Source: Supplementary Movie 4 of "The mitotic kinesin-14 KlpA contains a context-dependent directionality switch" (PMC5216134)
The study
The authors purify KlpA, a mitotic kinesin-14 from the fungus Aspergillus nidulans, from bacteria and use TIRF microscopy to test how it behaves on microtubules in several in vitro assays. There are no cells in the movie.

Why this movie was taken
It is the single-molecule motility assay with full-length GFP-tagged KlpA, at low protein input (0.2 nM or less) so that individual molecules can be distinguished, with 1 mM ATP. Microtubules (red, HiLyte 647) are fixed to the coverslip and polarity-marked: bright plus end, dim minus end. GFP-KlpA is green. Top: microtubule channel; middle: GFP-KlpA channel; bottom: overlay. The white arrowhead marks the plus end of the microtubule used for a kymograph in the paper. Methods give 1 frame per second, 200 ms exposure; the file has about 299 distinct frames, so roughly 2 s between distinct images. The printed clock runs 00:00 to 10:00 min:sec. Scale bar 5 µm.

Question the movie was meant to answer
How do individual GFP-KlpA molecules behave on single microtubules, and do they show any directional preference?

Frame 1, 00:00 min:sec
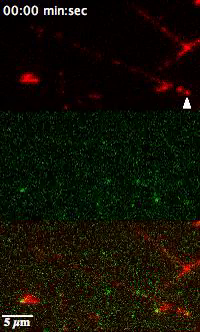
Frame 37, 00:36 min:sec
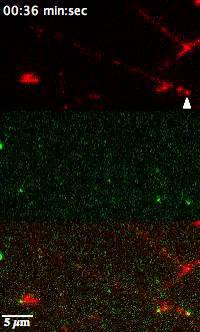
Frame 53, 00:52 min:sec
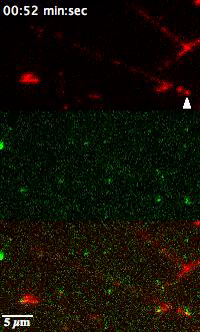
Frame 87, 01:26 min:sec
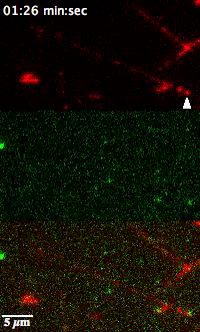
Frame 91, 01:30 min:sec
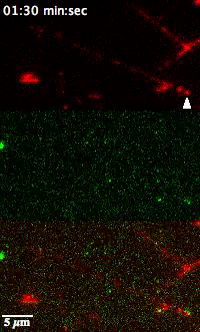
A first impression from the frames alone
A full-length kinesin-14 walks processively to the plus end, with no sustained minus-end run seen in ten minutes. Frames: GFP-KlpA spots take ordered positions along the marked lattice, always nearing the arrowhead. Runs go from 22 µm to the tip (0:30-1:35), 4 µm to the tip (2:43-2:55), 18 to 4 µm (2:37-3:24) and about 26 µm to the tip (6:48-8:12), mostly at about 0.3 µm/s. Only pauses and small back-shifts interrupt them. Established: kinesin-14s are typically minus-end-directed, and single Ncd dimers are poorly processive. Inference: one particle keeps hold of its track through very many steps in the opposite direction from the family norm, so something outside the conserved head-neck mechanism, possibly the N-terminal tail, sets direction and processivity here. Single-dimer identity is not proven for each spot.

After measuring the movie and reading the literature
Fungal kinesin-14 walks to the plus end
On one marked microtubule, all eight traced spots of a fungal motor from a family that normally walks the other way moved toward the plus end, one for about 25 µm, just as the authors' own paper reports and plots.

Some needed tests cannot be done from these files: counting bleaching steps on these walkers, or running a reference kinesin on these same tracks. The single-dimer reading of each spot therefore rests on the authors' separate measurements.

Kinesin-14 motors are expected to walk to microtubule minus ends, and single homodimers usually let go quickly. Here full-length KlpA does the opposite. On the one marked microtubule, all eight runs traced went toward the arrowhead, at 180-404 nm/s, the longest covering about 25 µm. The four runs named by the first reader are among them. An unselected slope search finds a strong plus signal near 320 nm/s and a minus signal no higher than beside the microtubule. Artificial minus runs of 10 µm would have been seen in 38-40 of 40 trials, but runs of 3 µm in only half, and dim short ones hardly at all. So the absence of sustained minus runs is sound for long runs only. The 'small back-shifts' are within tracking error.

Polarity rests on gliding controls: kinesin-1 moves microtubules with bright ends trailing, KlpA with bright ends leading. In movie 3 full-length KlpA again streams to the plus end before and after one bright particle crosses to the minus end; if that particle is left in, the scan favours minus. In movie 8, without the N-terminal region, two microtubules show no comparable plus runs and a bright particle goes to the minus end. Movie 9 could not decide the matter. Clusters are thus an unlikely cause, though one walker is brighter than the rest and the authors' bleaching histogram has a minority with three or four steps.

The reader's inference, that something outside the head and neck sets direction and processivity, is supported. How is untested here. The deletion also removes two coiled coils, and a stalk insertion is reported to reverse the motor with its tail present, so the tail is necessary in this form but not shown to act alone.

None of this is new. It is the headline of the source paper; the legend names this movie as the source of the leftmost kymograph of Fig. 2c, which shows the same runs. The paper adds 257 molecules at 300 ± 70 nm/s, a 10.5 µm run length, the bright minus-directed aggregates and the proposed tail switch. The observation is right, the interpretation is supported by the controls, and both are already the paper's own result.

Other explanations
1. Multi-dimer clusters make the runs (about 6%). For: 3-4 bleaching steps are a minority class; run A is brighter (640); no step count exists for any of the 8 walkers. Against: 7 of 8 walkers average 311-466, within the range of static spots that may themselves not be single; bright particles in movies 3 and 8 go to the MINUS end.
2. Reversed polarity label (about 1%). Against: KlpA and kinesin-1 gliding movies are opposite on the same kind of label. Limit: those microtubules carry TMR, not HiLyte 647.
3. Drift, flow or plain diffusion (under 1%). Against: static spots stay put; off-lattice lines show no directed signal; no 10 s reversal.
4. Contaminating plus-end kinesin (under 1%). Against: the moving spots are GFP, the protein is from bacteria, and removing residues 1-302 abolishes it.

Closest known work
Nearest: PMC5216134 (opened), the source paper. Same movie, same claim, same inferred role for the tail. Nothing of substance is left as new.
PMC11055046 (opened in part): theory; restates KlpA's plus-end processivity and reports second-hand that a 3×GS stalk insertion reverses it, so the tail is not the only determinant.
PMC9474454 (passages read): monomeric Ncd, Kar3 and KlpA heads become plus-end-directed when anchored by the C-terminus; gliding, not single-molecule walking.
PMC5852081 (passages read): cites KlpA as a plus-end processive homodimer; its own motor OsKCH2 goes to the minus end.
PMC4877575 and PMC5685778 (search abstracts only): bidirectional kinesin-5 Cin8; a different family.

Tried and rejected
Minus runs on the marked track: none above off-track background, with sensitivity limits from a check. The first injection test is discarded: detection was not tied to the injected place and had no zero-amplitude control; a check replaces it. Back-steps: not resolved. Duplicate frames: not found. A barrier 3 µm from the tip: not supported. Brightness as proof of single dimers: only suggestive. Whole-movie slope scan of movie 3: dominated by one bright particle and favours minus at 0.5-1 px/frame (30 minus against 13 plus at 0.5); split into windows in a check. Movie 9 scan: mixed with the sliding overlap, maximum 18 minus against 9 plus at 1 px/frame, not used.

